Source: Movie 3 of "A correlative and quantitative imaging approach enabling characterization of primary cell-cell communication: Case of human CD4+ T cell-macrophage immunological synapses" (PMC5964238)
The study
The authors put primary human blood CD4+ T cells together with macrophages grown from the same donor's monocytes (MDMs), and use live calcium imaging, cell tracking and later staining to study contacts between the two cell types.

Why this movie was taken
It is one of three time-lapses comparing T cells perfused over MDMs that were untreated (left, -sAg) or pre-pulsed with bacterial superantigen (right, +sAg), here labelled Donor A. It is not stated whether the superantigen was SEE alone or an SEA/SEB/SEE mix. MDMs carry CFSE and are shown in grey/white. T cells carry the ratiometric calcium dye Fura-2; their 340:380 ratio is shown on a 16-colour scale, with red and white as high calcium. Lines are T cell tracks, coloured by the maximum ratio of that cell: green up to 0.5, white 0.5 to 1.0, red 1.0 or more. Wide-field fluorescence, one image every 10 s; the printed clock appears to be min:s. T cells arrive by fluid flow, which slows after perfusion. Scale bar probably 50 µm (from the matching figure).

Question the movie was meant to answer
How do calcium levels and movement of T cells over MDMs compare with and without superantigen?

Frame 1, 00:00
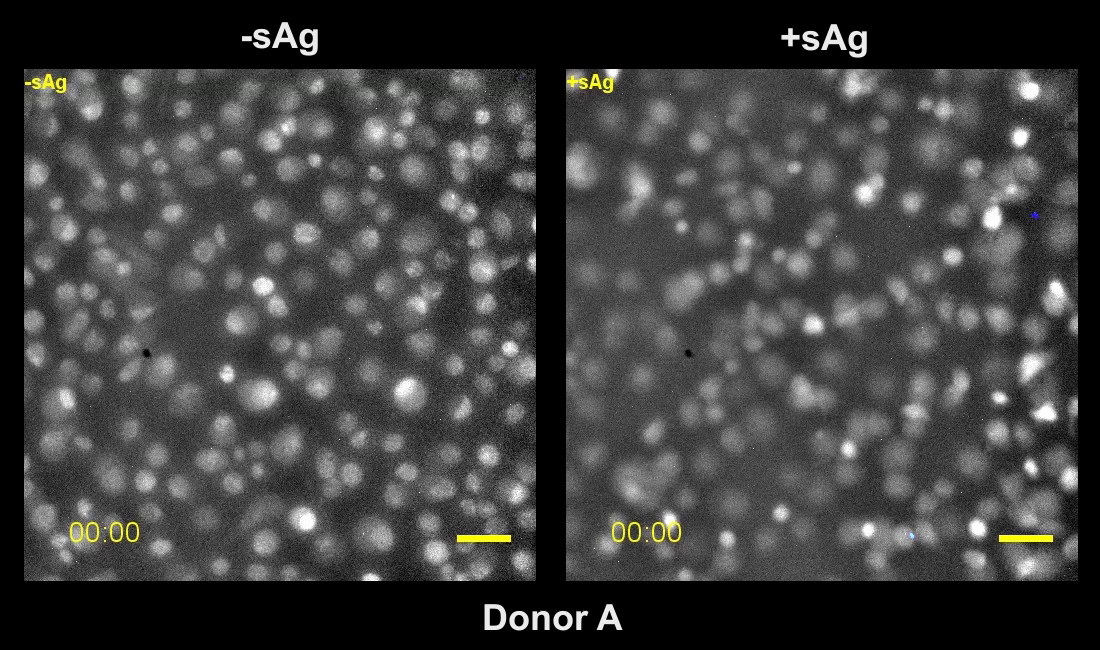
Macrophages carpet both chambers and wait for T cells that have hardly begun to arrive. These CFSE-labelled cells, grown from the donor's own monocytes, present peptides on MHC class II. Because the CD4+ T cells are autologous, few should respond to untreated macrophages. Superantigen bypasses peptide specificity: it clamps MHC class II to particular Vβ segments of the T cell receptor, so it can engage a sizeable minority of T cells, the fraction depending on which toxin was used. From other work, receptor engagement activates Lck and ZAP-70, then PLCγ1. IP3 empties the ER calcium store, and STIM1 opens ORAI1 channels for sustained entry, which raises the Fura-2 ratio within seconds to a minute or so. Sustained calcium also helps tell a crawling T cell to stop, so the experiment tests whether high calcium and arrest go together on pulsed macrophages.

For now the system is at baseline. The macrophages are mostly rounded and vary in size and CFSE load, with some clustering on the pulsed side. No T cell tracks exist yet. Two tiny low-ratio specks on the pulsed side are too small to be clearly whole T cells; they may be edges of first arrivals or noise. Neither side shows a calcium response.

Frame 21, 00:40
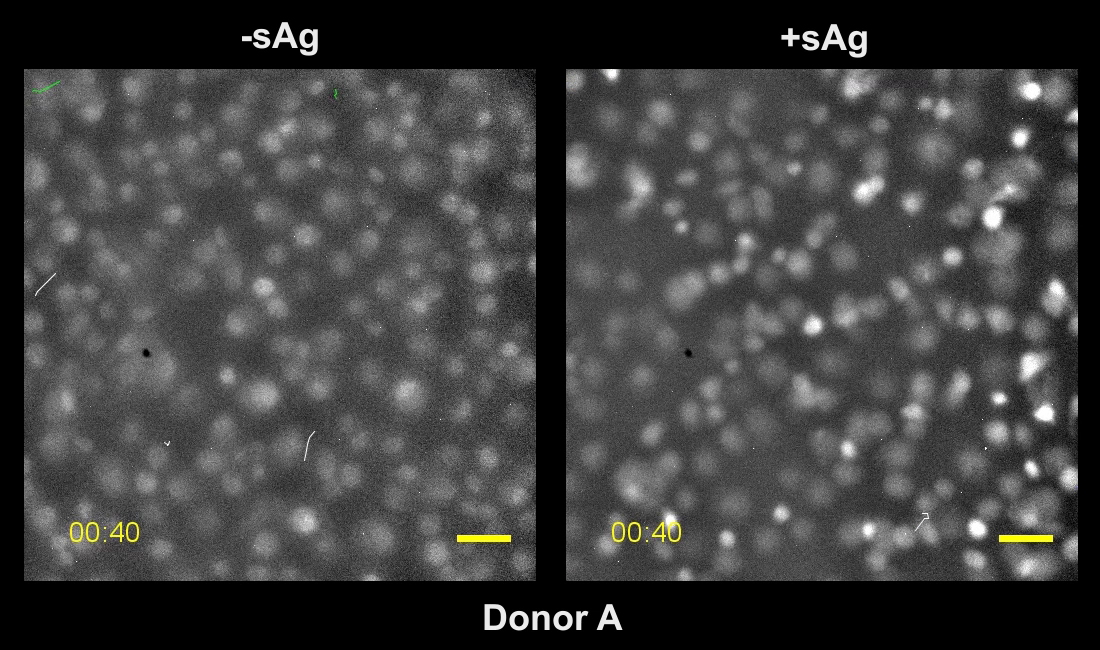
The first T cells are reaching the macrophages, and most of their movement is probably delivery by fluid rather than crawling. On untreated macrophages, one cell's track grew by roughly 25 µm in about 10 s, then barely lengthened. Crawling T cells usually cover about 10-15 µm per minute, so this looks like a cell carried by flow that then slowed or caught on the surface. Another moved about 25-30 µm over the interval, while two stayed nearly in place. On pulsed macrophages, one cell made a short run and then turned, with little net travel.

Tracks marked 0.5-1.0 occur on both sides and none reaches 1.0. Because each track carries its cell's maximum ratio, possibly reached later, it cannot time calcium entry, and too few cells are present to compare. One early speck now looks like a real T cell, since the pulsed-side track starts there. The untreated macrophages' fading is field-wide, so focus or background is likelier than CFSE loss.

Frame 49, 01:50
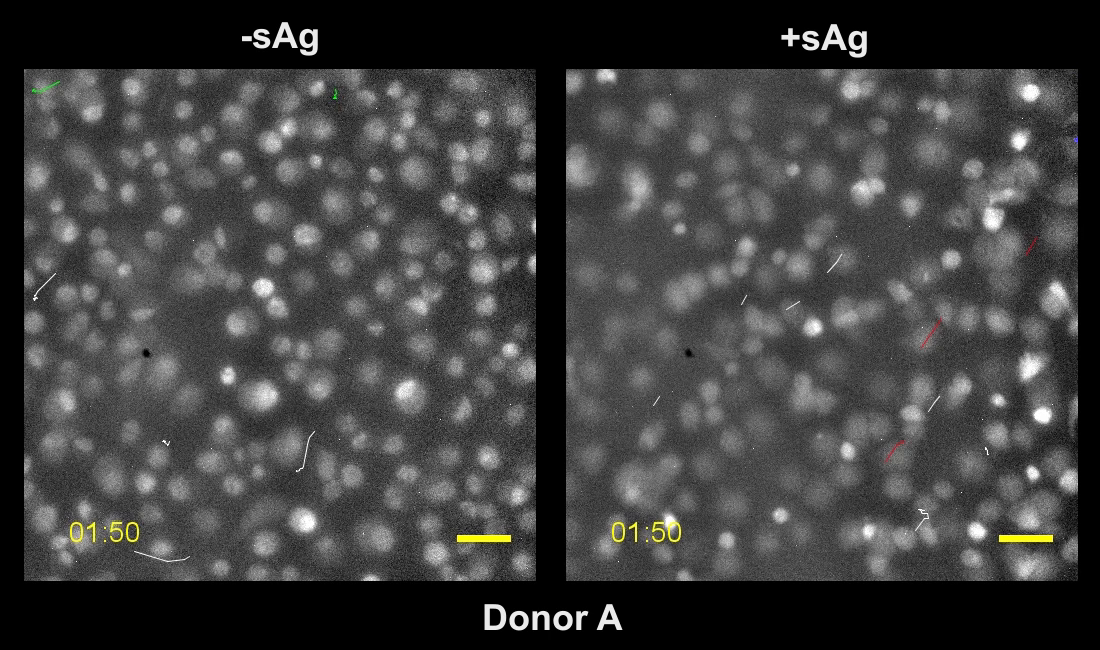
A small wave of T cells is now landing on the superantigen-pulsed macrophages, and the fluid is still delivering them. From about 01:30, roughly eight tracks start there; most are straight and nearly parallel, and some cover 20-30 µm in about 20 s. Independent crawlers would scatter in direction and move more slowly. Untreated macrophages receive flow-borne cells too: one new T cell there ran about 35 µm within 10 s at 01:30 and roughly 50 µm by 01:50.

Three of the pulsed-side cells have tracks marked 1.0 or above, a class absent from the untreated side. That fits superantigen engaging some receptors and opening calcium entry. The tracks do not show that it has happened yet: they may carry a later peak, and no high-ratio cell body is evident now.

Most earlier arrivals have settled. The first pulsed-side cell wanders almost in place, and two untreated cells make short hooks or jitter, while another there added about 15 µm in 70 s, a pace consistent with crawling. Slowing alone therefore does not mark activation; simple adhesion or weaker flow could explain it.

The untreated macrophages sharpened again by 00:50, which supports a focus shift over dye loss.

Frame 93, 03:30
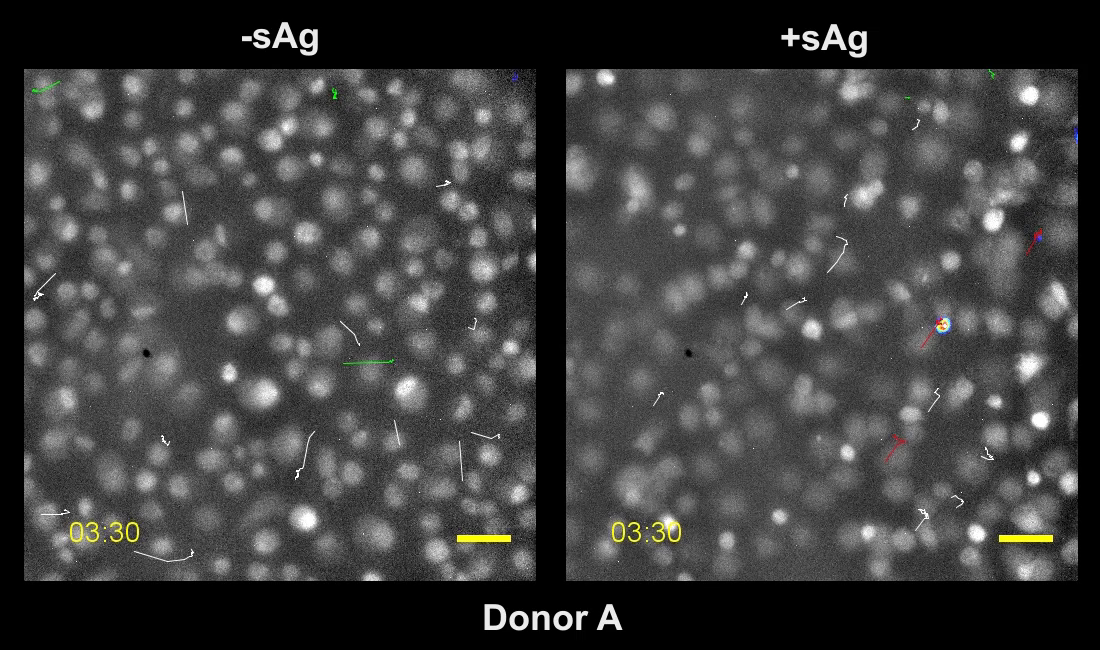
The first clear calcium response has begun in a T cell on the superantigen-pulsed macrophages. This cell stopped against or over a macrophage by about 01:50 and was still unlit at 02:50. Its ratio was low at 03:00, intermediate at 03:10, high by 03:20 and at the top of the scale by 03:30, confirming that its 1.0-or-above track marked a later peak. Arrest therefore came before this rise, by over a minute, so adhesion or weakening flow probably stopped the cell. The delay may reflect time to form a contact and engage enough receptors; the climb over about 30 s fits store release followed by ORAI1 entry, though the ratio cannot separate them.

A second cell of that class, also settled, lit in the same 03:00 frame but reached only a low ratio, already waning at 03:30. Two onsets in one frame could be coincidence; what differs clearly is how far each response went. The third cell shows none yet. Most neighbours just jitter in place.

Untreated macrophages receive about nine new T cells, several on straight 30-45 µm runs that suggest flow. None has a track reaching 1.0, and only a faint low-ratio speck flickers at the edge.

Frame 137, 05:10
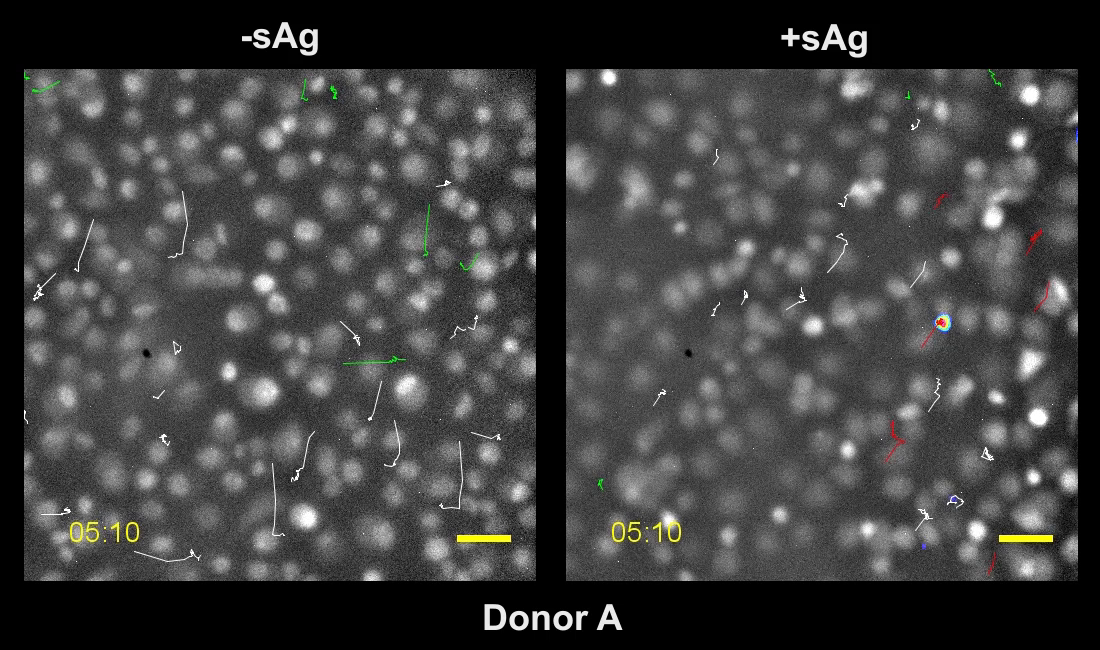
The responding T cell on the pulsed macrophages has held its calcium raised for about 100 s since its peak, staying within a few micrometres of where it stopped. A top-of-scale core persisted from 03:30 to about 04:50 and has begun to shrink by 05:10. A single emptying of the ER store would probably have decayed further by now, so this slow easing favours sustained entry through ORAI1, perhaps with feedback starting to limit it. Its track partly covers the cell, so small oscillations would be missed.

Neighbours show weaker, briefer signals. Around 04:00 two cells of the 0.5-1.0 class carried a low signal, gone or nearly gone by 04:50; another has a low signal now. These may be incomplete responses from too few engaged receptors, or ratios near the display threshold. The second 1.0-or-above cell lost its weak signal by 03:40, while the third crept on roughly 15-20 µm, unlit.

Three new 1.0-or-above tracks bring the pulsed side to six, their rises still unseen. Untreated macrophages still have none: T cells there arrive on straight runs up to about 65 µm, and several then hook sideways, perhaps from early crawling or changing flow.

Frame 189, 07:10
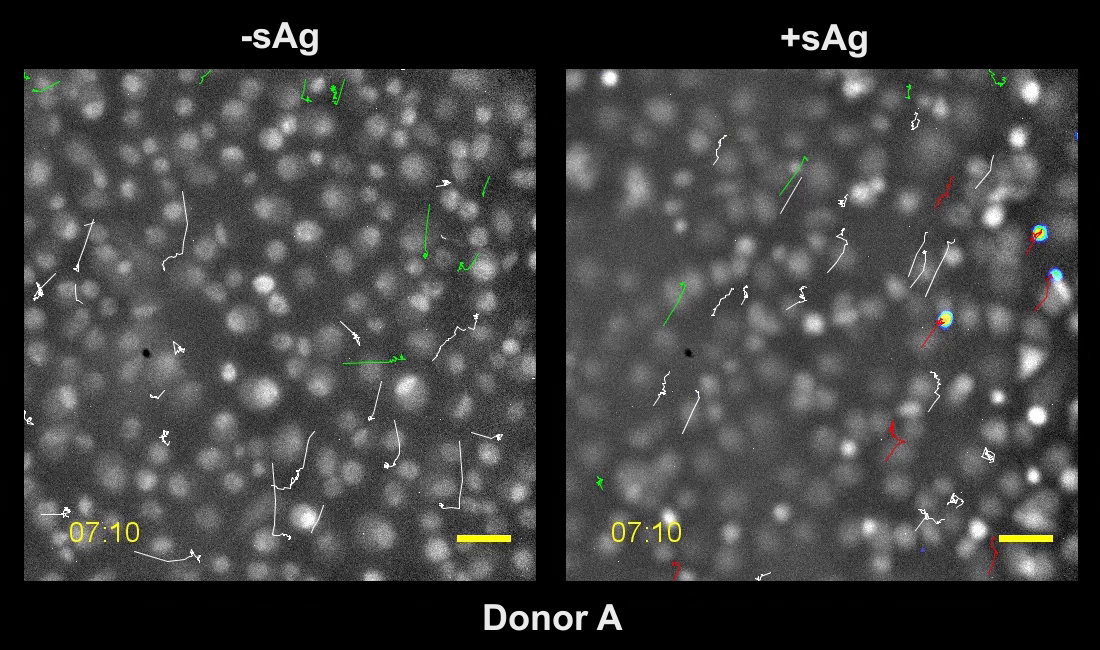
Calcium responses are spreading among the T cells on pulsed macrophages: two more have switched on, each after a different delay. One had arrived only at about 05:00, ran some 25 µm along a bright macrophage, settled by 05:20-05:30 and was already raised at 05:40. It peaked at 05:50 and has stayed mostly mid-scale. Here calcium rose within about 20 s of settling, so a long wait is not required. The other, which landed before 02:10 and had one weak transient around 03:00-03:30, rose weakly at 06:10 and strongly by 06:20. It repeats arrest before a strong rise, so stopping may give receptors time to engage.

The first responder has eased from its top-of-scale peak to a steady mid-to-upper ratio by about 05:50 and holds it. That peak and plateau fit store release followed by sustained ORAI1 entry. All three stay within a few micrometres while lit, which would suit stable contacts, although focus cannot show the interface.

Seven pulsed-side tracks are now marked 1.0 or above. Of the four not yet clearly raised, one flickered at a low ratio around 05:40 and another has crept roughly 10-15 µm. An untracked T cell cut off by the chamber edge also brightened at about 06:00-06:20. Fresh arrivals on straight 25-60 µm runs show flow persists.

Untreated T cells still have no such track. Most jitter, but three gained roughly 20-25 µm over two minutes in new directions, a speed consistent with crawling.

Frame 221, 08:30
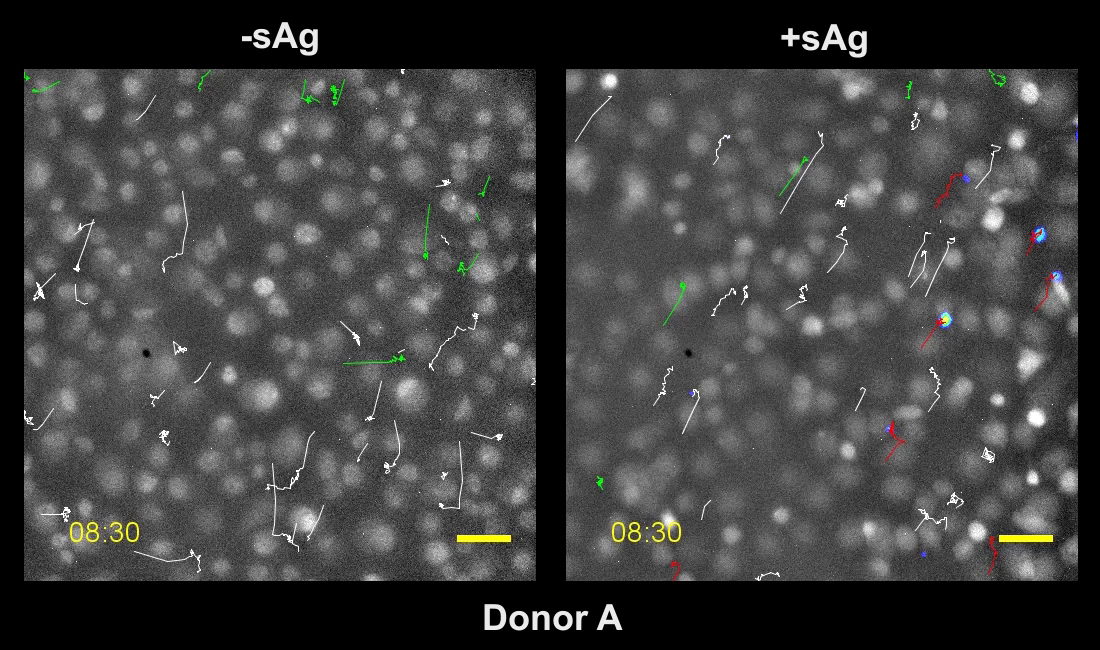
The first three responders on pulsed macrophages keep their calcium raised without moving off, but their plateaus are beginning to diverge. The two nearest the bright, crowded macrophages look somewhat lower by 08:30, particularly the one against the bright macrophage, while the third still reaches mid-to-upper scale. Partial decline could reflect calcium pumps and feedback limiting ORAI1 entry, or weakening receptor signals; focus may contribute.

Two more cells of the 1.0-or-above class now carry a low signal. One has stayed almost in place and been weakly lit, perhaps intermittently, since about 07:20. The other crept sideways some 15 µm over the interval, a crawling speed, and lit only at 08:30. So a cell can begin to show calcium soon after moving, and full arrest beforehand is not an obvious requirement.

One cell of the 0.5-1.0 class also held a low signal from 07:50, probably a partial response. Untreated T cells gained new tracks but none at 1.0; one low speck at 07:50 was gone by 08:00.

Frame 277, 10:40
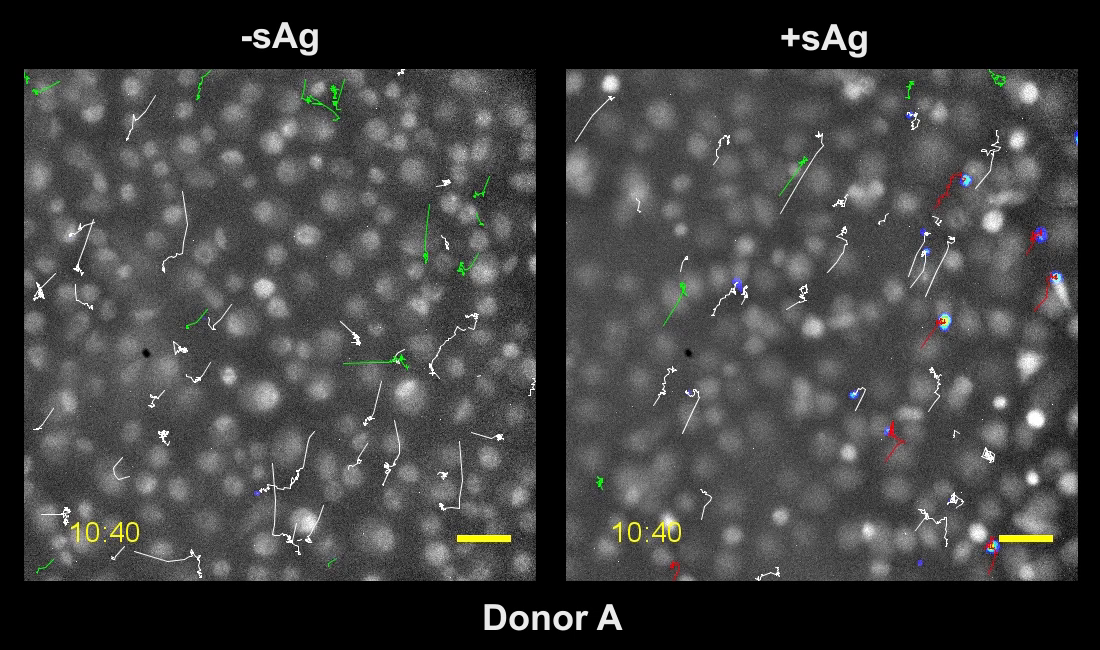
Five T cells on the pulsed macrophages have now shown clear calcium rises, four of them still raised, and activation shows in more than one order. The T cell that lit while crawling climbed from a low ratio to mid-scale by 09:00, shifting only a few micrometres as it did, then peaked around 10:00-10:20 in place. This is the first case here in which arrest accompanies or follows calcium onset, consistent with calcium acting as a stop signal. Another 1.0-or-above cell, near the chamber's lower edge, switched on strongly by 09:50; its lit body still shifted several micrometres over the next minute, so a rise does not always mean a complete stop.

The cell against the bright macrophage recovered by 09:10-09:50, so its earlier dip was not a lasting decline; fluctuating receptor signals or store refilling are possible, as is focus. Its neighbour faded to a low ratio, while the first responder stays high.

Several 0.5-1.0 cells show weaker signals: one peaked around 09:40-10:00 and then faded, and another lit at 10:30. These suggest graded responses.

Untreated T cells show one faint speck and still no track reaching 1.0. New tracks are mostly short there, probably reflecting weaker flow.

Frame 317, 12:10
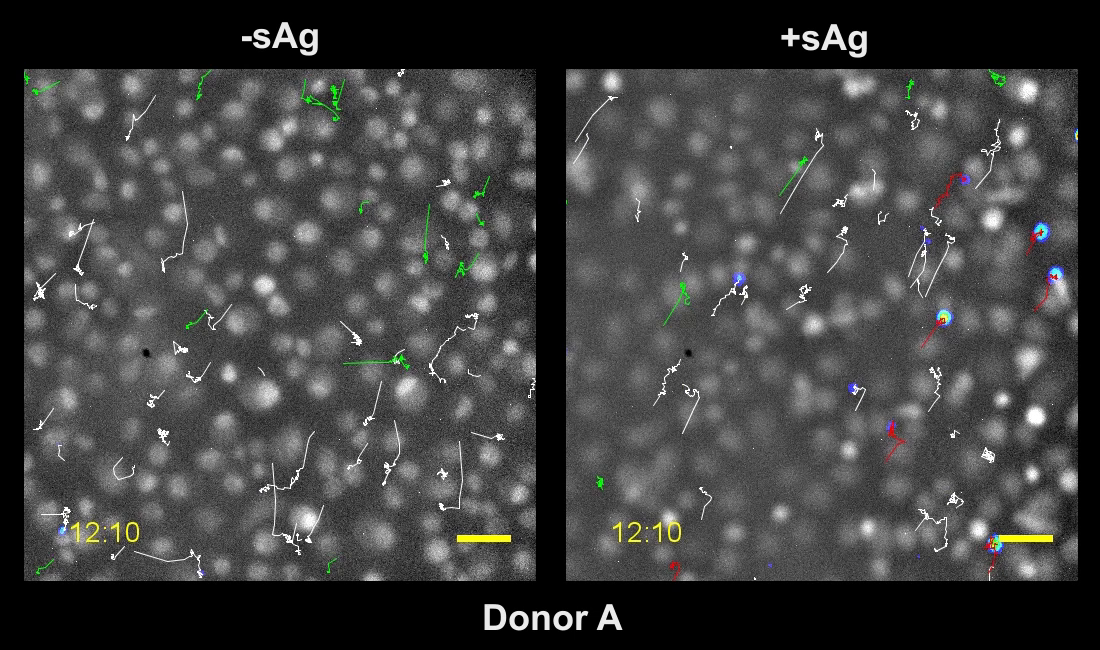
Calcium signalling on the pulsed macrophages is now fluctuating within individual T cells: two switch back on as another winds down. The responder that had faded stayed low through 11:30, began to climb at 11:40 and held a clearly raised ratio from 11:50, having shifted only a few micrometres. The cell near the chamber's lower edge did the same: it fell to a low ratio by about 11:10-11:40, then rose again from 12:00 to a mid-scale peak at 12:10 without leaving its spot. Their fades were therefore not permanent shutdowns. Renewed receptor engagement, reopening ORAI1 entry, is a plausible cause; in naive mouse CD4+ T cells on antigen-presenting cells, calcium responses were mostly oscillatory (PMC3784497).

The cell that lit while crawling fell to a low ratio between about 11:40 and 12:10, yet stayed put. Adhesion may outlast the calcium peak, at least briefly. The cell against the bright macrophage and the steadiest responder remain high, so these differences are cell-specific rather than a field-wide focus change.

Among untreated T cells, one of the 0.5-1.0 class rose quickly at 11:30 to a mid-scale core and has been falling since 11:50. A substantial calcium rise is therefore not exclusive to superantigen; tracks reaching 1.0 still are here.

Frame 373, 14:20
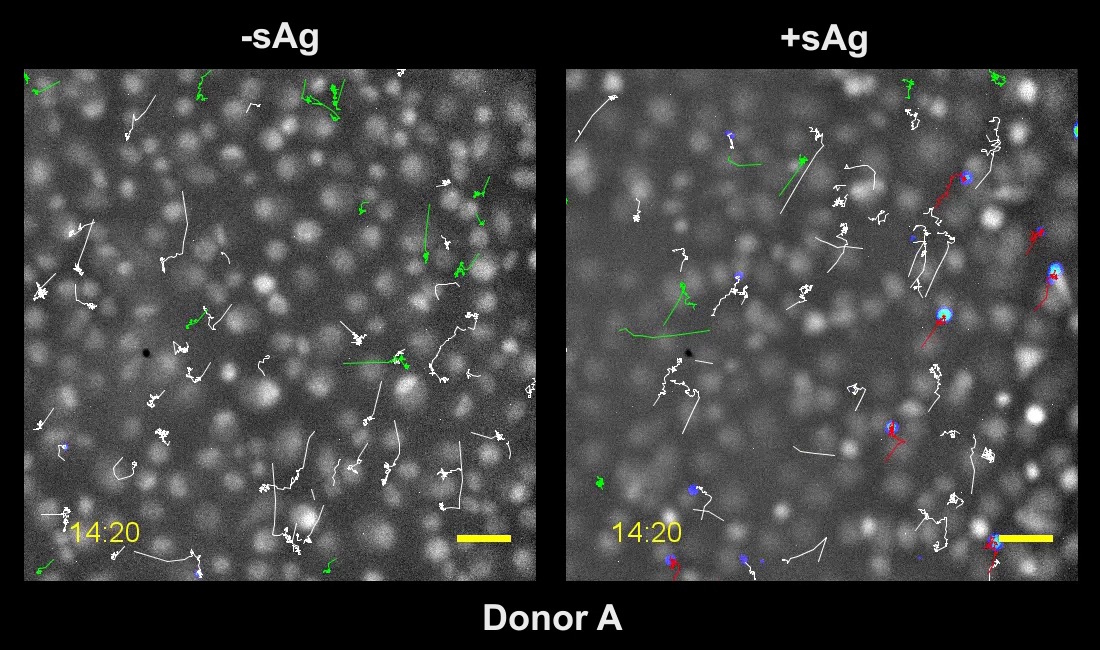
Calcium on the pulsed macrophages keeps rising and falling cell by cell. The T cell that had jumped back up at 11:50 held its rise through 12:50, weakened from about 13:20 and was almost dark by 14:20. Its neighbour against the bright macrophage stayed high, arguing against a focus change. A repeat transient without departure fits intermittent receptor signalling, with pumps clearing calcium once ORAI1 entry falls. The cell near the lower edge fell by 12:50 but is raised again at 14:00-14:20, its third episode in place. Another stationary 1.0-or-above cell was low through about 13:20, clearly raised by 13:40 and lower again at 14:20. The steadiest responder holds, and an untracked cell at the chamber edge has been mid-scale since about 12:40.

Low signals appear in several other T cells, including a 1.0-or-above cell that had shown only brief flickers; no new track joins that class.

New arrivals run in a different direction from earlier ones; one covered about 50 µm within 30 s, too fast for crawling, so residual flow has probably shifted.

The untreated cell's rise ended by 13:00, but a second 0.5-1.0 cell near the untreated chamber's lower edge rose twice, around 12:30-13:00 and 13:40-14:00, without moving away. Repeated episodes therefore occur without superantigen too; in other work, human T cells show spontaneous ORAI1-linked calcium signals without antigen (PMC5747518). No track there reaches 1.0.

